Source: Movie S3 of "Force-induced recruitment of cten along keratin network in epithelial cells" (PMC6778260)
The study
The authors apply local mechanical strain to cultured epithelial cells with a micrometer-sized glass needle and film fluorescently tagged tensin family proteins, which reside at focal adhesions, to test how they respond to force. The needle is placed on a sacrificial cell and moved away, so strain reaches the neighbouring cells through cell-cell contacts; the analysed cells are not touched by the needle.

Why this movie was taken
Most experiments use MDCK cells; this one repeats the stretch in a second line, 184B human mammary epithelial cells (label at top right), expressing GFP-tagged cten (tensin 4). Left panel: transmitted-light view of cells and needle. Right panel: GFP-cten fluorescence in greyscale (spinning disk confocal, 40x objective, 37 °C) of apparently the same field; only some cells are visibly fluorescent. The clock (minutes:seconds) runs from 00:00 to 05:30 over 67 frames, about 5 s apart if evenly spaced. The scale bar length is not stated for this movie.

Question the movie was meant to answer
Does the distribution of cten in 184B cells change when they are stretched, and if so, where and when?

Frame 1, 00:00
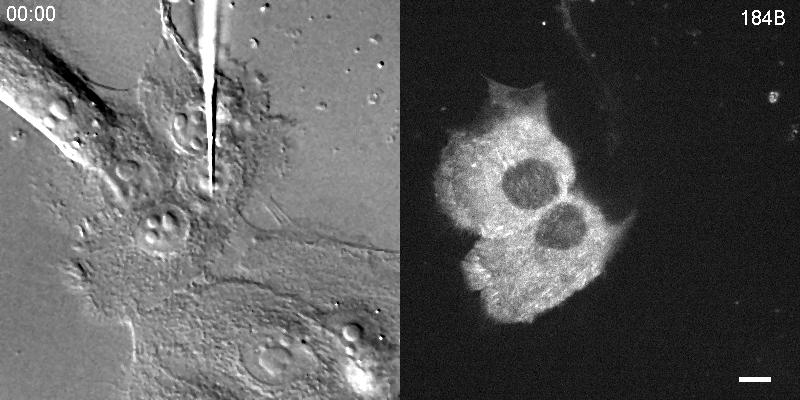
The two cten-expressing 184B cells are at rest, joined to non-expressing neighbours in a small epithelial cluster, before any visible pull. Such cells are mechanically coupled: cadherin junctions link their actomyosin networks across cell borders, while integrin-based focal adhesions anchor actin bundles to the substrate. From other work, cten binds integrin β tails through its C-terminal PTB domain and also carries an SH2 domain, but it lacks the N-terminal actin-binding region of larger tensins, so adhesions are its expected home.

Here most GFP-cten forms a diffuse cytoplasmic pool, excluded from both nuclei. Short, oblique streaks, clearest toward the margins of the lower cell, are probably focal adhesions, though without an adhesion marker this is inferred. No long cten-bearing fibres cross either cell. The brighter strip between the nuclei could simply be thicker cytoplasm, so it is not evidence of junctional enrichment.

The needle tip lies on a non-fluorescent cell bordering the pair, which probably serves as the sacrificial cell. Moving it should load the pair through their shared contacts, testing whether cten stays at adhesions and in the cytoplasm or redistributes to structures carrying the new tension. The large soluble pool could supply rapid recruitment without new synthesis.

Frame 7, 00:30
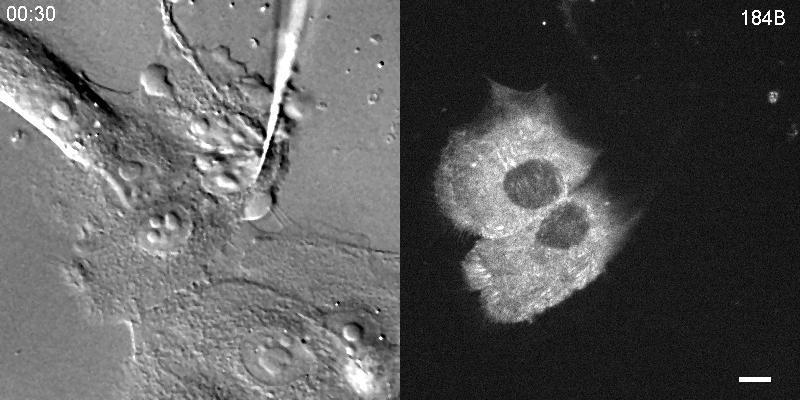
The needle is now dragging the sacrificial cell away from the cten-expressing pair, and strain is reaching both cells through their shared contacts. The upper cell's rounded margin becomes angular by about 00:25 and is drawn into a point by 00:30, while the lower cell's adjacent edge fans outward. Their far margins and nuclei hardly move, so the substrate adhesions there are holding and deformation is concentrated near the pulled contacts. Most of it comes late, probably because the sacrificial cell itself deforms first. That cell blebs within seconds, consistent with its membrane separating from a damaged cortex.

GFP-cten has not clearly relocated: no long fibres span either cell. The diffuse pool looks dimmer and the short streaks in the lower cell stand out slightly more. Thinning of the stretched cytoplasm, a focus shift or bleaching could explain this as well as early recruitment. Any cten response therefore lags behind the visible deformation.

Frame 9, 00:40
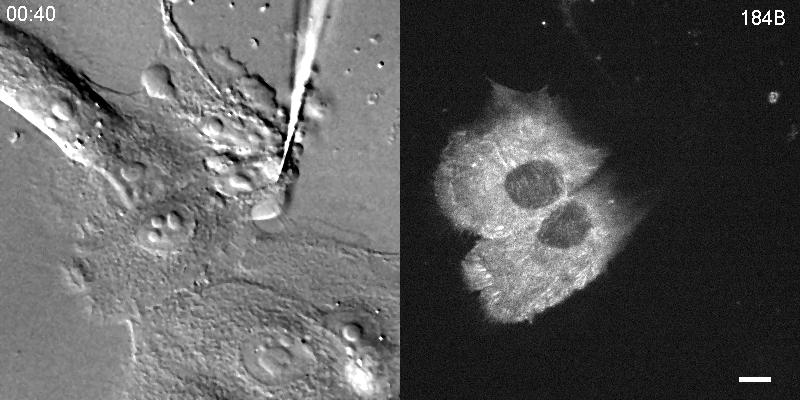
The sacrificial cell is still pulling on the pair, but the needle is slowing: most of its travel falls in the first five seconds, so the neighbours are now being stretched in smaller increments. The upper cell's point lengthens slightly, and the lower cell's fanned edge reaches farther while growing fainter, as expected if cytoplasm there thins and its soluble cten is spread over a longer path. The far margins stay put and the nuclei barely shift, so substrate anchorage still resists the pull and the contacts have not visibly torn.

GFP-cten remains mostly diffuse. Short streaks along the lower cell's margins persist, arguing that its probable adhesions survive the load. Faint linear texture near the pulled edges is too close to noise to call fibre recruitment. If cten responds to tension, probably by binding a cytoskeletal network that must first take up load, ten more seconds of strain have not made that response clear.

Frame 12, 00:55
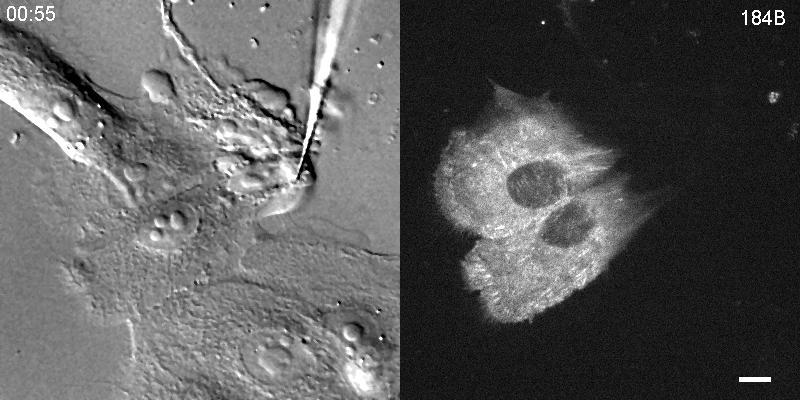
The sacrificial cell is still being dragged outward, slowly at first and faster in the last five seconds, so the neighbours are under growing strain. As it builds, the upper cell develops the first convincing cten response: straight GFP-cten streaks, hinted at by 00:45, now run from beside its nucleus into the pulled point, parallel to the load. The lower cell's fanned edge lengthens with only faint linear texture, and both nuclei shift slightly toward the pull while the far margins stay anchored.

Uniform thinning should dim this region, so bright lines within it suggest that soluble cten is binding structures under tension. Within about 15 seconds, recruitment from the existing pool is likelier than synthesis. Because cten lacks the larger tensins' N-terminal actin-binding region, stress fibres are not its obvious partner. Reviews report that cten accumulates along tension-bearing keratin filaments when epithelial cells are stretched [PMC12383349, PMC10305691], so these lines are probably keratin bundles linked to the loaded contact. Without a keratin or actin marker here, that remains an inference, and ridges or folds of stretched cytoplasm remain possible. Marginal streaks persist, so probable adhesions are not visibly emptied.

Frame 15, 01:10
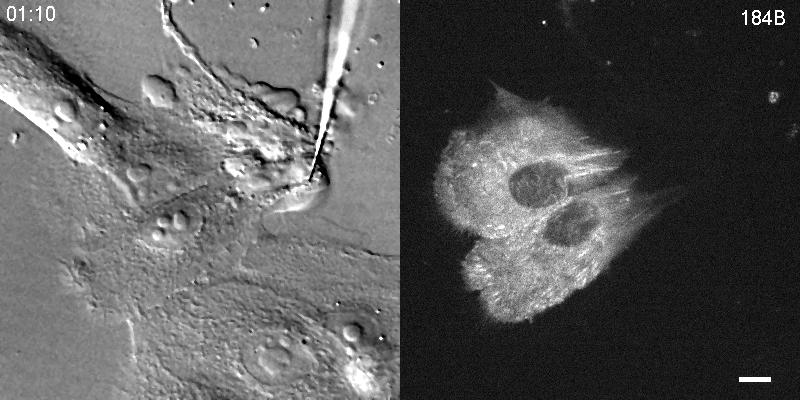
Cten is accumulating on linear structures along the line of pull, and the response now reaches the second cell. In the upper cell, the streaks between the nucleus and the pulled point become sharper, brighter and slightly longer. In the lower cell, fine parallel lines emerge beside the nucleus and in the previously hazy fanned edge.

The needle makes most of its small advance by 01:00 and then creeps, yet the streaks remain distinct and the lower cell's lines become clearer. That timing favours progressive binding from the soluble pool to loaded bundles, probably of keratin, over a purely geometric effect of stretch, though tightening folds remain possible. Keratin bundles are usually slack and wavy in unstretched cells and would take up load only after being drawn straight, which could explain why cten lags behind the deformation. How cten attaches is unresolved; its SH2 domain is one candidate.

Marginal streaks persist and the far edges hold, so this looks like an added cten location, not a visible emptying of probable adhesions.

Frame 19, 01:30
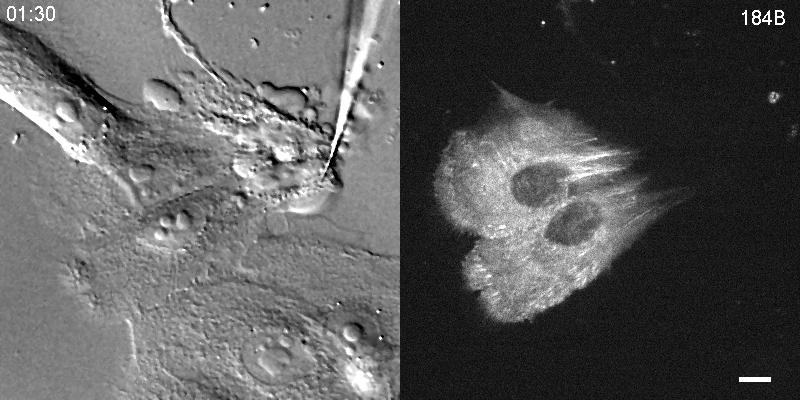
Cten keeps building up on the load-bearing lines as strain rises slowly. The needle creeps for about fifteen seconds, then steps farther between 01:25 and 01:30, drawing both pulled tips slightly outward. In the upper cell, the bright streaks beyond the nucleus reach farther into the tip, and finer ones join them nearer its upper border, so more of the stretched cytoplasm now carries cten. In the lower cell, faint lines through the fan and along its outer edge become easier to follow, though they stay weaker, perhaps because that cell bears less load or holds fewer pre-existing bundles.

The streaks were already strong during the slow creep, which fits continued capture of soluble cten by strained bundles, probably of keratin. The last step could also have straightened folds or bundles into view. The nuclei shift slightly with the pull while the far margins hold, and marginal streaks persist, so probable adhesions still retain cten and anchor the pair.

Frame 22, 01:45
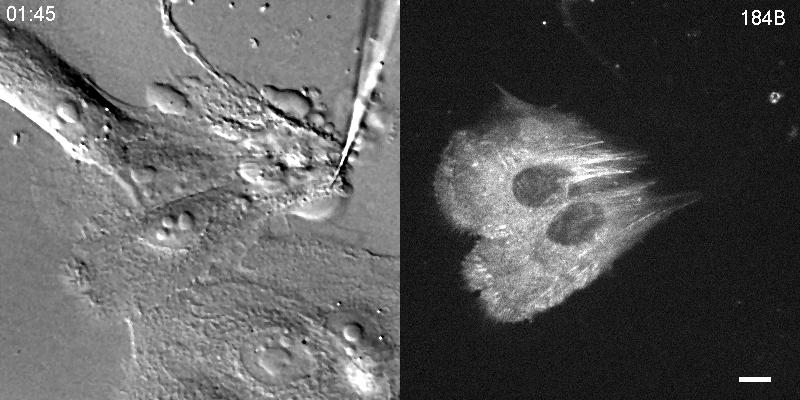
The lower cell's cten response is catching up with the upper cell's, so the accumulation is now a shared reaction of both strained neighbours. Its faint texture resolves into discrete parallel lines, one running along the outer edge almost to the pulled tip. In the upper cell, the streaks, including the finer ones near its upper border, become crisper and extend outward with the stretched tip.

The needle moves mostly during the first ten seconds and then slows, with both tips following it by a small distance. The lines are clearest at the end, which suits binding that continues after each increment of strain, although straightening bundles or a slight focus change could also sharpen them. In other cells, the LIM protein zyxin gathers at strained sites on actin stress fibres within seconds [PMC3749209]. Cten may be a keratin counterpart of such a sensor, recognising strained filaments or a partner already on them, rather than sharing zyxin's actin target.

The far margins hold and the marginal streaks remain, so probable adhesions still anchor both cells without obvious loss of cten.

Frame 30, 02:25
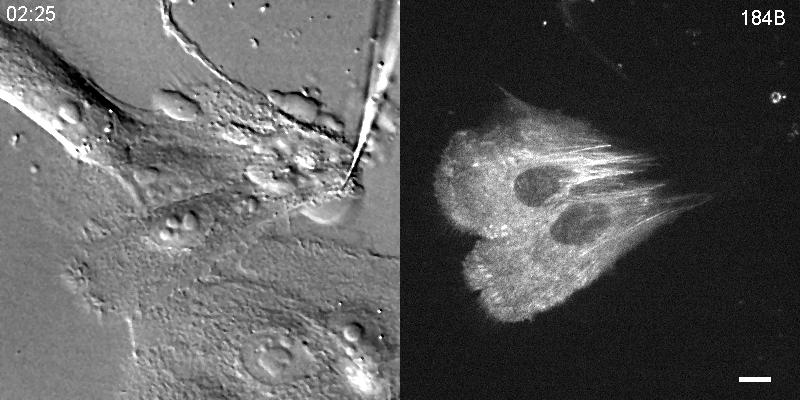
The pair is now in slow, sustained extension, with cten held on the strained lines as they lengthen. The needle creeps outward without a large step, and both pulled tips follow without visibly tearing away. In the upper cell, the streaks reach farther into the tip, and a fine one near the upper border becomes longer and more continuous. In the lower cell, lines fill more of the fan and follow its outer edge. Its nucleus, already drawn out from about 1.3 times as long as wide at rest to 1.6 by 01:45, shifts slightly farther along the pull and changes shape little, so the force reaching the cell interior is nearly steady.

Continuous lines that lengthen with the cell fit cten on a load-bearing network, probably keratin. Line contrast in the upper cell rises by little more than a tenth in these 40 seconds, after about 40% in the preceding 35, so binding may be nearing balance with release.

The lower cell's marginal streaks look weaker, but they dim with the cytoplasm around them and keep nearly the same contrast. Thinning or a general fall in signal therefore explains the change better than cten leaving these probable adhesions, and the far edges still hold.

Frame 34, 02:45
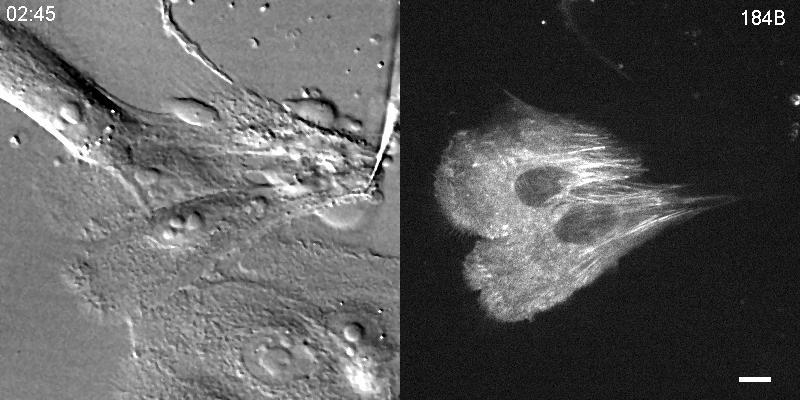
The load is being redistributed within the pair, probably because part of the upper cell's contact with the sacrificial cell is yielding. From about 02:30, the upper cell's outer tip shortens and blunts, although the needle creeps outward and then steps farther between 02:40 and 02:45. A fully coupled edge should have followed it. Nearer its upper border, however, the same edge still moves outward, so the cell is not detached as a whole. By 02:45 a small, smooth, cell-free-looking area is appearing beyond the blunted tip, which suggests slippage or partial junction failure there more than simple withdrawal of thin cytoplasm.

The lower cell and the adjoining border still follow the pull, and the lower cell's tip sharpens and lengthens most in the last step. Several cten lines there now brighten and converge on the tip, as expected if its probable keratin bundles carry more force and capture more cten.

The upper cell's streaks remain bright and multiply near its blunted edge, so the bundles there probably still bear tension through the remaining contact. The far margins of both cells still hold.

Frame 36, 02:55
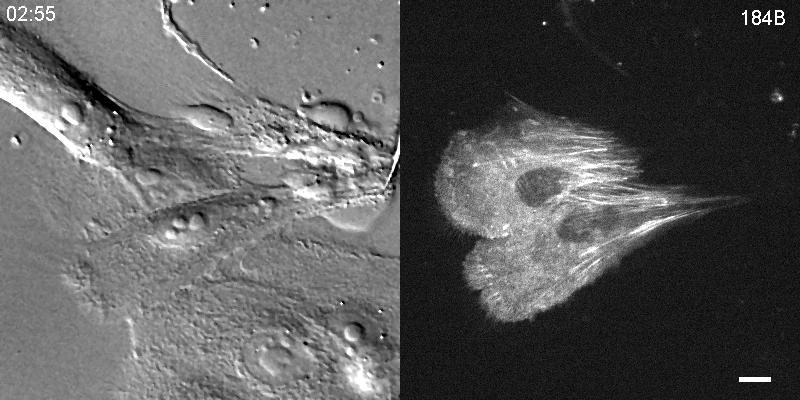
The outer part of the upper cell's contact with the sacrificial cell is opening, and more of the pull passes to the lower cell. The smooth, cell-free-looking area beyond the upper cell's blunted tip enlarges mostly by 02:50, as the needle steps outward, and then persists; a fluid-filled bleb remains possible. The tip recoils slightly instead of following. Closer to the upper border, the same cell's edge is still drawn outward and still meets the sacrificial cell, so its contact is only partly lost.

The lower cell's tip and nucleus follow the needle, and its cten lines brighten and extend farther back along the outer edge, consistent with bundles carrying force deeper into the cell. The upper cell keeps bright streaks, as expected if the surviving contact and its own myosin keep its bundles under tension, although slow unbinding of cten would look similar.

The clearest gain in the lower cell is in oblique lines behind its nucleus, aligned with the pull, while the short streaks at its far margin sharpen only slightly. The nucleus itself looks less distinct, probably because cten-bearing lines and stretched cytoplasm overlie it, although a small focus shift could add to this.

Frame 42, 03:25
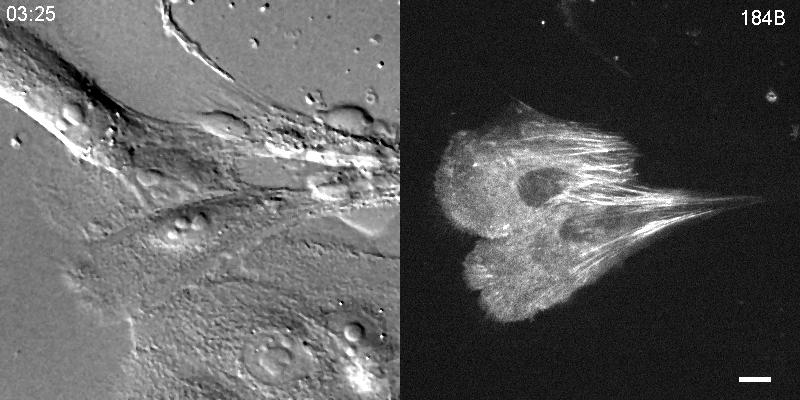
The pull is carried by the lower cell, by the border it shares with the upper cell and by the part of the upper cell's edge that is still attached. Between these paths, the torn contact keeps opening. The smooth area beyond the upper cell's blunt edge lengthens along the pull, mostly after 03:15 as the sacrificial cell moves faster. It stretches between the stationary part of the edge and the departing cell, which favours a true gap over a bleb.

The lower cell's tip creeps outward and narrows. Its cten lines brighten and draw together into it, consistent with more force per bundle, though crowding as the cell narrows also raises brightness.

Facing the gap, the upper cell does not lengthen, but its shoulder above the gap still meets the sacrificial cell and is drawn outward. Streaks stay crisp right up to the edge and increase near that shoulder, so cten follows the part of the cell that is still being pulled. The lines facing the gap may be kept loaded through this shoulder, the shared border and myosin; slow unbinding is the alternative. The far margins hold, and short streaks remain in the lower cell's.

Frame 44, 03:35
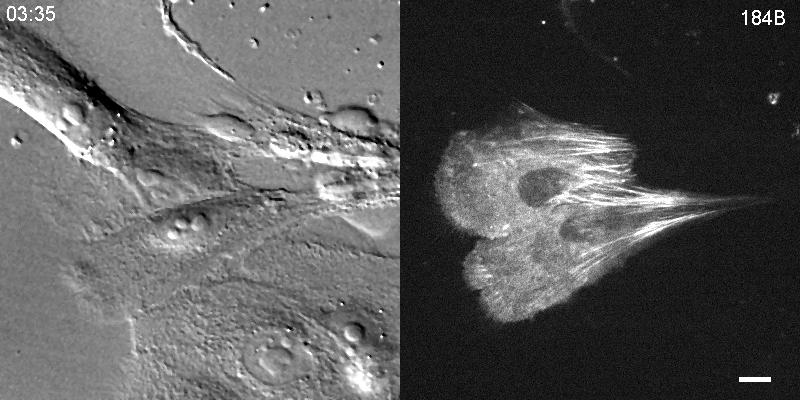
The pair is in slow, partly decoupled extension. The lower cell still follows the sacrificial cell, its tip creeping outward and narrowing a little, while the part of the upper cell's edge that faces the gap stays put. The gap lengthens slightly, somewhat more after 03:30, which again favours a true opening over a bleb and suggests that the lost contact is not re-forming. Above the gap, the upper cell's shoulder still meets the sacrificial cell, so that cell remains under external load.

Cten's distribution changes little within these ten seconds. The lines converging into the lower cell's tip remain bright, and the upper cell's streaks still reach its blunt edge about a minute after the tip stopped following the pull. Such persistence fits bundles kept under tension by the remaining contact, myosin and the shared border, but slow cten release would look the same; fully unloading the cell would separate these.

Since the start, diffuse cten far from the pulled edges has dimmed by about a fifth in both cells, which fits a soluble pool feeding the lines, though thinning cytoplasm would also lower it. The short marginal streaks keep their contrast, so probable adhesions are not obviously the source.

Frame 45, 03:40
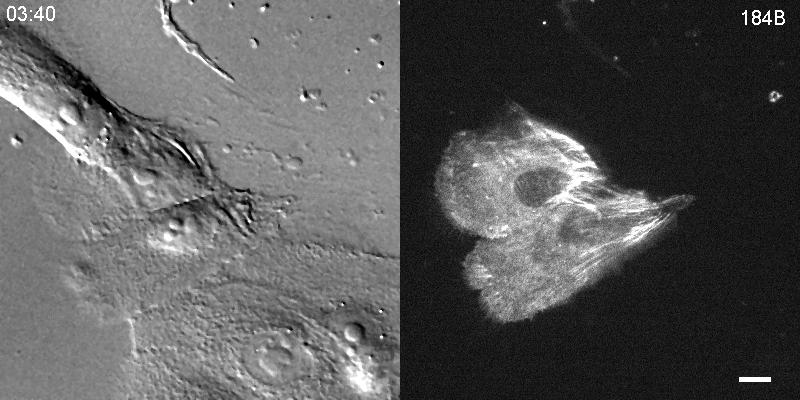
The pair has been abruptly unloaded: the sacrificial cell is gone from the field, and both neighbours recoil within one five-second interval. The rapid shortening shows that they stored elastic tension, probably shared between the actomyosin cortex and stretched filament networks. The lower cell's drawn-out tip collapses to a short, folded end and its nucleus shifts back, its outline still obscured by overlying lines, while the far margins stay put, so substrate anchorage outlasted the connection to the sacrificial cell. Whether junctions, cell bodies or retraction strands gave way is not resolved.

The upper cell's blunt edge also springs back strongly, most of all at the shoulder above the former gap, where it had still been attached. Both cells were therefore under external tension until release.

Cten has not left the bundles yet. Its lines shorten, and many near the upper nucleus bend and bunch into thick bright patches, as slack filament bundles would. Crowding explains this brightness better than new recruitment. Release of cten is therefore slower than mechanical recoil.

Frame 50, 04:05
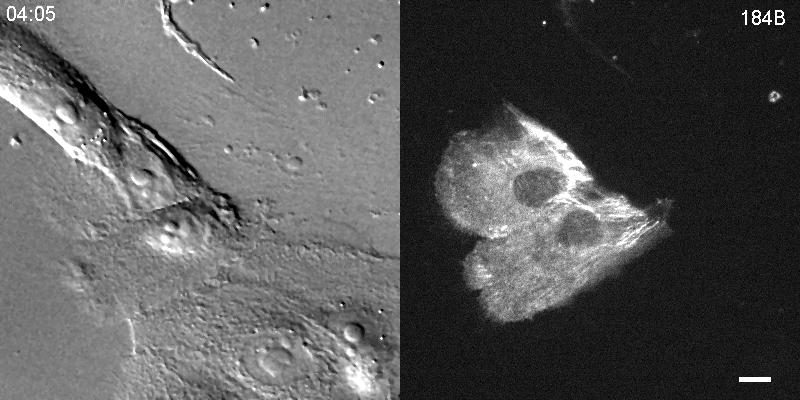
With the external pull gone, cten begins to leave the lower cell's slack bundles while the pair slowly finishes recoiling. The lower cell's tip keeps shortening, mostly by about 03:55 and then barely, a decaying creep expected of a viscoelastic cytoskeleton after its fast elastic recoil. Its nucleus becomes rounder and clearer over the same period, about 1.4 times as long as wide compared with 1.7 when last clearly outlined under load, and so close to its resting shape.

The long cten lines along the lower cell's outer side fade into the diffuse pool within about 10–20 seconds, leaving shorter, wavy lines near the tip. Crowding during shortening should brighten them, so their fading favours cten unbinding or bundle disassembly, although a focus change could contribute.

The upper cell differs: as its edge retreats, its bright patches merge into a band along the recoiled border, which brightens by about half. Compaction of cten-bearing bundles into a smaller space explains this most simply; residual myosin tension or slower release could help to keep it. Marginal streaks remain in the lower cell, so cten at probable adhesions seems less dependent on the applied strain.

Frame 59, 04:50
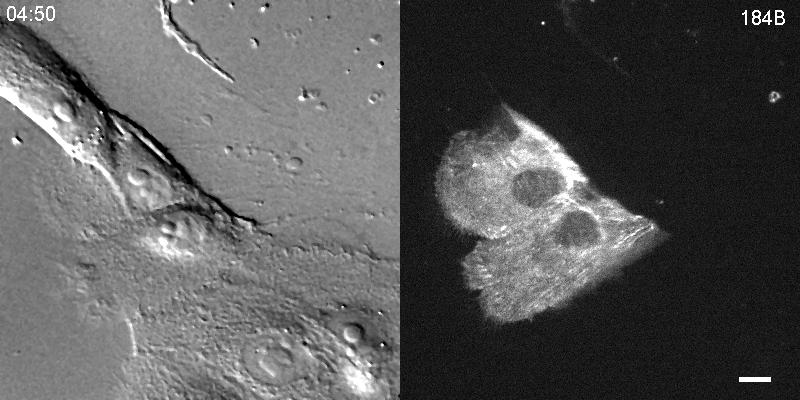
The pair has nearly finished recoiling, and cten continues to leave the bundles released from external strain, now more slowly and unevenly. Nuclei and far margins barely move, while the lower cell's lines thin out: the sheaf beside its nucleus and toward the border with the upper cell loses strands progressively, leaving a few fine lines at the tip by 04:50. Line contrast at the tip falls by about 15%, while the pair's total GFP signal falls by only 3–4%, so unbinding or bundle disassembly explains the fading better than bleaching.

The ragged torn end is tidied mostly by about 04:20. Its faint ruffled projection disappears, and the free edge then draws into a smoother line while the tip's remaining wavy cten lines straighten. This probably reflects myosin taking up slack, so the surviving lines may be bundles the cells have re-tensioned themselves.

The upper cell's border band stays bright but becomes smoother, consistent with a compacted, possibly contractile edge that still holds cten. Marginal streaks persist in the lower cell, supporting a separate adhesion pool.

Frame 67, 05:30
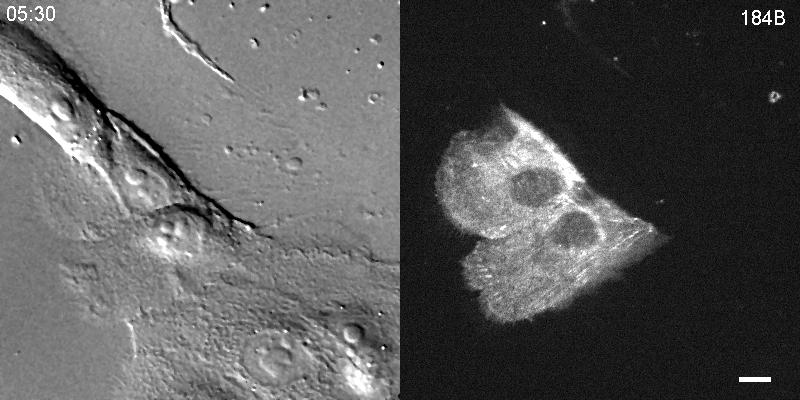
The pair has settled into a new mechanical balance, and cten continues a slow, incomplete release from the bundles. Nuclei and margins hardly move, so the remaining changes owe little to recoil. In the lower cell, the last lines at the tip straighten and thin gradually into a few fine, partly dotted lines, and the fine strands between its nucleus and the free edge dim. This fits cten leaving as bundles lose tension or disassemble, with myosin probably keeping the survivors taut. The pair's total GFP signal is almost constant over these 40 seconds and is 97% of its starting value, so bleaching explains little, though a small focus drift could add to the fading.

Not all the cten on recoiled structures leaves. The upper cell's border band evens out but stays bright nearly two minutes after the pull was lost, and a bright arc hugs the pulled side of the lower cell's nucleus and continues toward the upper one. Both lie along raised ridges in transmitted light, so compacted bundles and thicker cytoplasm probably contribute; a self-tensioned contractile edge or slow release remains possible.

Marginal streaks persist in the lower cell. Across the movie, strain therefore adds cten to bundles, probably of keratin, within tens of seconds without visibly emptying adhesions, and its loss only partly reverses this.

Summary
Two GFP-cten-expressing 184B cells were mechanically coupled to a sacrificial neighbour and anchored to the substrate at their far margins. At 00:00 cten was mostly cytoplasmic, with short marginal streaks that are probably focal adhesions. The needle pull deformed both cells by 00:30. Cten appeared on lines parallel to the load in the upper cell by about 00:55, and in the lower cell between 01:00 and 01:45. These lines, probably keratin bundles [PMC12383349, PMC10305691], most likely drew on the soluble pool and strengthened as strain rose. From about 02:30 the tip of the upper cell stopped following the pull and a gap opened beyond it, while its shoulder stayed attached; load shifted toward the lower cell, whose lines brightened and converged. At 03:40 the sacrificial cell was lost and both cells recoiled within one frame interval, so both had been under tension. Many of the lower cell's lines faded over the next 10–20 seconds and the rest more slowly. At 05:30 a few lines, an arc beside the lower nucleus and the upper cell's bright border band remained, as did the marginal streaks.

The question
Yes. Stretch moves cten onto long linear structures aligned with the pull, between the nuclei and the strained edges. Lines are absent at 00:00, convincing by 00:55, clear at 01:10, and extensive at 02:45 and 03:35. Most of the lower cell's lines are lost by 05:30, although total GFP is still 97% of its starting value, which supports dependence on strain. The movie answers where and when clearly for this pair, but not what cten binds: it has no filament or adhesion marker, no diffusible GFP control and no unstretched cell followed in parallel, and only two cells respond. Companion movies of the study help. Lines also form under stretch in a cell labelled +CD, presumably treated with cytochalasin D, which argues against intact actin fibres as the scaffold. A tensin 1 cell stretched strongly shows no such lines, so thinning alone does not make them. Thinning, bundling and focus changes still affect brightness, and marginal adhesions show no obvious cten loss.

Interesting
First, the upper cell kept a bright border band after recoil, while the lower cell lost most of its lines. Cten may report internally generated tension, or release slowly. I am unsure, because transmitted light at 05:30 shows a raised ridge there, so thick, compacted cytoplasm could explain the band. Laser-cutting the bundles, inhibiting myosin and co-imaging keratin and a volume marker would help.

Second, marginal streaks persist at nearly constant contrast while the lines come and go, suggesting two cten pools with different force dependence. My confidence is moderate, since focus may have varied. FRAP with paxillin and keratin markers, plus PTB and SH2 mutants, could separate them.

Third, the lower nucleus elongates under load, from about 1.3 times as long as wide to 1.7 by 02:30, and is near 1.4 at 04:05, probably because strained bundles transmit force to it largely reversibly. I am fairly confident of the shape change, less of the route, since general cell stretching would also deform it. Disrupting LINC complexes or keratin while repeating the pull, with a nuclear marker imaged in three dimensions, would test this.

